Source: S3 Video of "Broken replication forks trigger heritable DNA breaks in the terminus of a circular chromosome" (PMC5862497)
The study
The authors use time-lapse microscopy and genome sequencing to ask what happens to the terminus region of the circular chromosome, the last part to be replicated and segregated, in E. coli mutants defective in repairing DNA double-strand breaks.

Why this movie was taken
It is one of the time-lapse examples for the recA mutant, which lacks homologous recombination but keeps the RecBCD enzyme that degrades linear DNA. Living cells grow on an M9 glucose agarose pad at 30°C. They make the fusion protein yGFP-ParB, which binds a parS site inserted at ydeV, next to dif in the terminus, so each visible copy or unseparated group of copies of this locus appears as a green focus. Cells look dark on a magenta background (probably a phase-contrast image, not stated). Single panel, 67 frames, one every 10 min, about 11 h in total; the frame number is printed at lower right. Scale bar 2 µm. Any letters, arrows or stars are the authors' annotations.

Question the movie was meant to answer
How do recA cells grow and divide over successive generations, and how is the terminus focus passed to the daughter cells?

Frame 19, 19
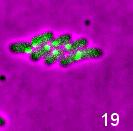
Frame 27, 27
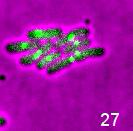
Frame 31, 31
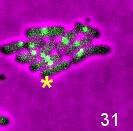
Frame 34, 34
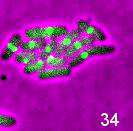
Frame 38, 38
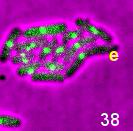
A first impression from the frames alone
The undivided bright cell seems to lengthen linearly, not exponentially, while showing one terminus focus. Seen, using lengths in the notes: about 2.1 µm at birth (frames 18-19), 3.3 µm near frame 34 and about 6 µm at frame 67. That is about 0.008 µm per minute in both intervals. Exponential growth at the early rate would predict nearly 9 µm by the end. One focus is seen through most of this time. Inference: biosynthesis may be capped by a fixed amount of usable DNA template, as expected if genome copy number becomes limiting in a cell that elongates without completing replication. Crowding or ageing of the pad could also slow growth late on.

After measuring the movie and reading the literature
One undivided recA cell abruptly slows its growth
In a colony of E. coli unable to do recombination repair, one cell grew normally to about the length at which its neighbours divide, then failed to divide and lengthened at a quarter to a half of its earlier relative rate for over six hours, while five of the six other cells measured grew faster than it did.

Not testable here: chromosome number, DNA damage, origins. No cause is therefore shown, and the slowdown is one cell.

What is seen: the bright cell at the top falls behind exponential growth, but 'linear' is not the best description. I traced its midline in every frame. It lengthened exponentially from 1.8 to 2.9 µm by frame 28, doubling in about 124 min. It then slowed to 0.0013/min over frames 30-38, partly recovered, and reached 6.2 µm at frame 67. A line wins over one exponential across the whole course, but with badly correlated residuals; models with a break near frames 28-29 fit better. After frame 38 the absolute rate is near constant apart from one slow spell, as the reader said.

Of six other focus-bearing cells compared over matched frames, five grew faster. Two did so in the first slowdown, at 0.0055-0.0056/min; an adjacent edge cell grew at 0.0052 against 0.0020 at the end. Against this, the curved inner cell C grew no faster (0.0018), and cell D overlapped the top cell over frames 38-47. Uniform pad ageing is unlikely; local crowding is not excluded.

The slowdown began near the neighbours' division lengths, 2.6-3.2 µm, when the sister separated its foci and this cell did not. Its focus stays mostly single, with ambiguous frames late.

The reader's idea, a fixed DNA template, has a strong precedent. PMC11666246, opened in passages, shows sub-exponential growth in replication-arrested single-genome cells, with recA deletion making little difference. Against simple dilution, that study finds the growth effect in poor media mainly beyond physiological size, whereas this cell broke abruptly at division length. The right 'e' cell had one focus in 13 of 13 frames 31-43 while doubling in about 138 min. Its own growth also fits a line slightly better, and one focus may hide several copies, so this does not settle it. A chromosome lesion that stops division and removes template is my preferred inference, at about 35%.

Focus-less cells eventually stop; one in S2 first grew for about 14 frames.

The source legend already says this cell elongates from frame 30 without dividing, and the text suggests partial DNA degradation. Figs 3 and 4, S2 Fig and S2 Table hold no growth kinetics. Three other movies show no comparable cell in the frames viewed. New is only the timing and size of the slowdown in one cell.

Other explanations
(1) Dilution of an intact genome, the reader's idea; about 27%. For: near-constant absolute rate after frame 38; sub-exponential 1N cells in PMC11666246; C is also long, mostly one-focus and slow. Against: abrupt onset at normal division length and later recovery; in poor media PMC11666246 sees the growth effect mostly beyond physiological size; right 'e', one focus in 13 of 13 frames 31-43, grows 3.3 to 6.4 µm with doubling about 138 min. Not decisive: one focus may be several unseparated termini, so ploidy of all these cells is unknown. (2) Local crowding or confinement; about 15%. For: C inside the colony is as slow, D and E are slower than N1, and the plateau lies between neighbours. Against: the top cell has a free upper side and N1 beside it doubles in 129 min. (3) Pad ageing; about 6%. For: D and E later are slower (198-207 min) than UR earlier (126). Against: N1 at the end; UR and right 'e' during the first slowdown. (4) Other physiology, such as high GFP-ParB load or the Phi80 prophage; about 13%. For: unusually bright cytoplasm (about 100 vs 35 for the colony late, a check, display scaled). Against: already bright while growing normally. (5) Measurement artefact; about 4%. The same method finds exponential growth in N1, the right cell's parent, UR and the top cell before frame 28. SOS filamentation is excluded by established knowledge (recA cannot induce SOS).

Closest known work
PMC11666246 (eLife 2024; opened in passages): replication-blocked E. coli with one nucleoid grow sub-exponentially, converging to linear; recA deletion made little or no difference; effect on growth appears later in M9 glycerol and alanine. Same: undivided E. coli on a pad, falling relative rate, independent of SOS. Differs: induced arrest, verified ploidy, many cells, smooth dilution; here one spontaneous recA cell, unknown ploidy, abrupt onset. PMC5862497 (source; opened): reports the elongation of this very cell, not its kinetics. Not opened, seen as search results only: PMC6959608 (repair-dependent division delay after a break), PMC2585057 (replichore inversions inhibit division and elongation). Left as new: only the measured break and partial recovery in one cell.

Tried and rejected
Linear growth throughout: rejected (breaks at 29 and 38), though nearly constant rate after 38 is allowed. Exponential at the birth rate: rejected. Width gain hiding exponential volume: rejected. Uniform pad slowdown: rejected by N1, UR and right 'e'. Elongation with one focus as sufficient cause: not supported by right 'e', but C goes the other way. 'Focus-less cells are flat', as I first wrote, is too strong: S2's first one grew 2.82 to 3.49 µm over frames 16-30 before stopping; S2's second, S3's first starred cell (35-55) and B2 (51-66) show no net growth. Sister length: not measured, its right end is unclear. Right 'e' after frame 48: leaves the field. Right 'e' 31-47 itself fits a line slightly better than an exponential (AIC difference 13) and its rate falls late, so line-versus-exponential over one doubling is weak evidence; comparison of relative rates is stronger.

